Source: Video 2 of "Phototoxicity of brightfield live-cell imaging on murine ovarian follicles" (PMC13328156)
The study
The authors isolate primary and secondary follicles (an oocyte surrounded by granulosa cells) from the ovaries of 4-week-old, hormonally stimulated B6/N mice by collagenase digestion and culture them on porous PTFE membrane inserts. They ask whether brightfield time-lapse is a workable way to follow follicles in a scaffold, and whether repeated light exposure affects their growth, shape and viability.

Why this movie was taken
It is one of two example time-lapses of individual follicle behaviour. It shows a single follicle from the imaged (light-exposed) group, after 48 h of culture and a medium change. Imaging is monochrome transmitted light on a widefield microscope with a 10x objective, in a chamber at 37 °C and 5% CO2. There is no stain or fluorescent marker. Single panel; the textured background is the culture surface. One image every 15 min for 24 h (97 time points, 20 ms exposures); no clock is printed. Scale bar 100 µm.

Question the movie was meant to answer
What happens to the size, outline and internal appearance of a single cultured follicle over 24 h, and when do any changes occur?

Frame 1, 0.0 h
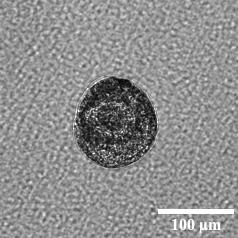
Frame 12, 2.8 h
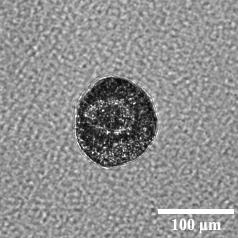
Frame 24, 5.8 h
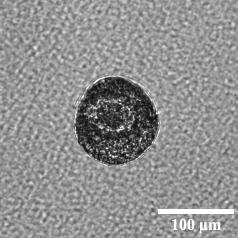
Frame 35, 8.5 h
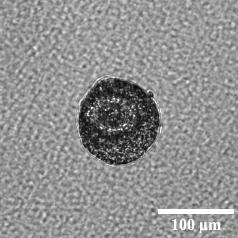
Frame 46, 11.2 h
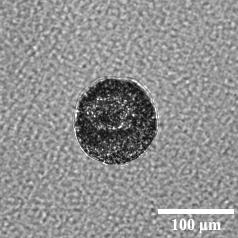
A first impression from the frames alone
Presumed oocyte drifts toward the future exit wall many hours before rupture. Seen (measured in the notes): the ring centre lies about 7 µm from the follicle centre at the start, 11 µm at 8.5 h, 17–19 µm at 14–16 h and about 24 µm by 18.5–19.2 h, toward the wall that later bulges. Inference: granulosa on that side may thin, or cells on the far side may push, so growing eccentricity could be a label-free early warning of expulsion. Slow rolling of a follicle whose oocyte was already eccentric could give the same projection.

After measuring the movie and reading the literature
Egg edges off-centre hours before follicle expels it
In the one cultured mouse follicle that was filmed losing its egg, the outline of the egg moved steadily off-centre before the exit, most clearly over the last 11 hours or so, but a single flat movie cannot rule out slow turning of the follicle and cannot show that the shift predicts expulsion.

What cannot be shown comes first. One follicle of one was filmed expelling its oocyte, in a single focal plane. No depth data, no second expulsion and no clear oocyte ring in the other movie exist, so neither prediction nor mechanism can be tested. A rough brightness proxy in two follicles that did not expel shows a large steady offset in one and drift in the other, which leans against the early-warning idea.

The observation itself holds. An oocyte normally sits enclosed by granulosa cells. Here the ring taken as its border lies 8.5 µm from the follicle centre at the start, 12 µm at 8.5 h, 17-18 µm at 14.5-16.5 h and 25 µm at 18.5 h, errors mostly below 0.5 µm, confirmed by a second fit and by three outline thresholds. Background drift is negligible. The final exit is several times faster and ends with a 39 µm body outside.

The meaning changes with time. Up to about 10 h, half of the small rise comes from the follicle centre shifting, and ring and shell texture fit one rigid motion (p 0.63). From 10 to 16 h the ring advances 7 µm towards the exit while the centre does not retreat, and in the second half ring and shell differ by 6.0 +/- 2.1 µm, with rigid in-plane motion fitting poorly (p 0.002). The shell evidence is uneven: only four of seven tiles moved opposite to the ring. The exit side narrows and the far side widens. Direction was not predictive early: the offset pointed about 50 degrees above left for 12 h, the exit at 14 degrees.

Turning is the main rival. Rolling along the membrane would need 21-44 µm of centre travel, which is absent. Turning on the spot by 23-46 degrees is not excluded before 17 h. Thinning or pushing by cells is inference only.

The source paper shows this follicle in Fig. 5b as an example of dying, with shrinking at 18 h and extrusion by 24 h, but does not describe or plot oocyte position (other figures). Premature extrusion in culture is known. The nearest tracking study, of ovulation, saw oocytes leave the centre only in the final hour. What remains new is one measured time course of a known failure, with relative movement likely but unproven from about 10 h. Z-stacks of many follicles, expelling and not, would decide it.

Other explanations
1. Out-of-plane turning of a follicle with an already eccentric oocyte: about 35% as main cause before 17 h. For: only 23-46 degrees is needed if the true offset is 20-30 µm; different depths can give different texture motions; the first 9 h fit rigid motion. Against: no-slip rolling needs 21-44 µm of centre travel, while the centroid moved under 3 µm along the exit axis by f70; it does not explain inward wall movement or shrinkage. Turning on the spot is not excluded.
2. Outline asymmetry (the reference centre moves): about 7% as sole cause; about half of the rise to 9.8 h and a third by f76, but none of the f40-f64 ring advance.
3. Stage drift, focus or segmentation: about 3%.
4. Early-warning sign: untested, n=1 chosen because it expelled; proxy shows offset or drift in 2 of 2 follicles that did not expel.

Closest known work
Nearest: PMC11567896 (opened at passages), live 3D tracking of ovulation in isolated mouse follicles. Same: oocyte leaves the centre and the wall thins at the exit. Differs: hormone-triggered ovulation of antral follicles; oocytes left the centre only in the final hour. What is left as new: a measured offset time course before extrusion in one degenerating preantral follicle, rising hours before exit.
PMC2967553 (opened at passages): review; granulosa migration in flat culture leaves the oocyte open to premature extrusion. Same failure; no position time course in the passages read.
PMC5845041 (opened at passages): time-lapse of mouse ovarian slices with extruded oocytes; follicle area tracked, oocyte position not in the passages read.
PMC1262772 (opened at passages): preantral follicles rupture in culture as basement membrane integrity is lost; no oocyte tracking in the passages read.
PMC7253941 and PMC4786255 (opened at passages): not relevant to oocyte position.
PMC3033320 and PMC11500180: search results only, not opened.

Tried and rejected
Stage drift and threshold choice: rejected as causes. Outline change as sole cause: rejected for f40-f64. No-slip rolling: rejected by lack of centre travel. My own earlier wording that the shell as a whole moved opposite to the ring: withdrawn, since only 4 of 7 tiles did and the first half fits rigid motion. Synthetic-shift check of the texture method: 0.11 px/frame added, 0.07-0.13 recovered. Control movie: weak proxy only. Ten open-literature searches found no oocyte-position time course before premature extrusion; title/abstract matching only.

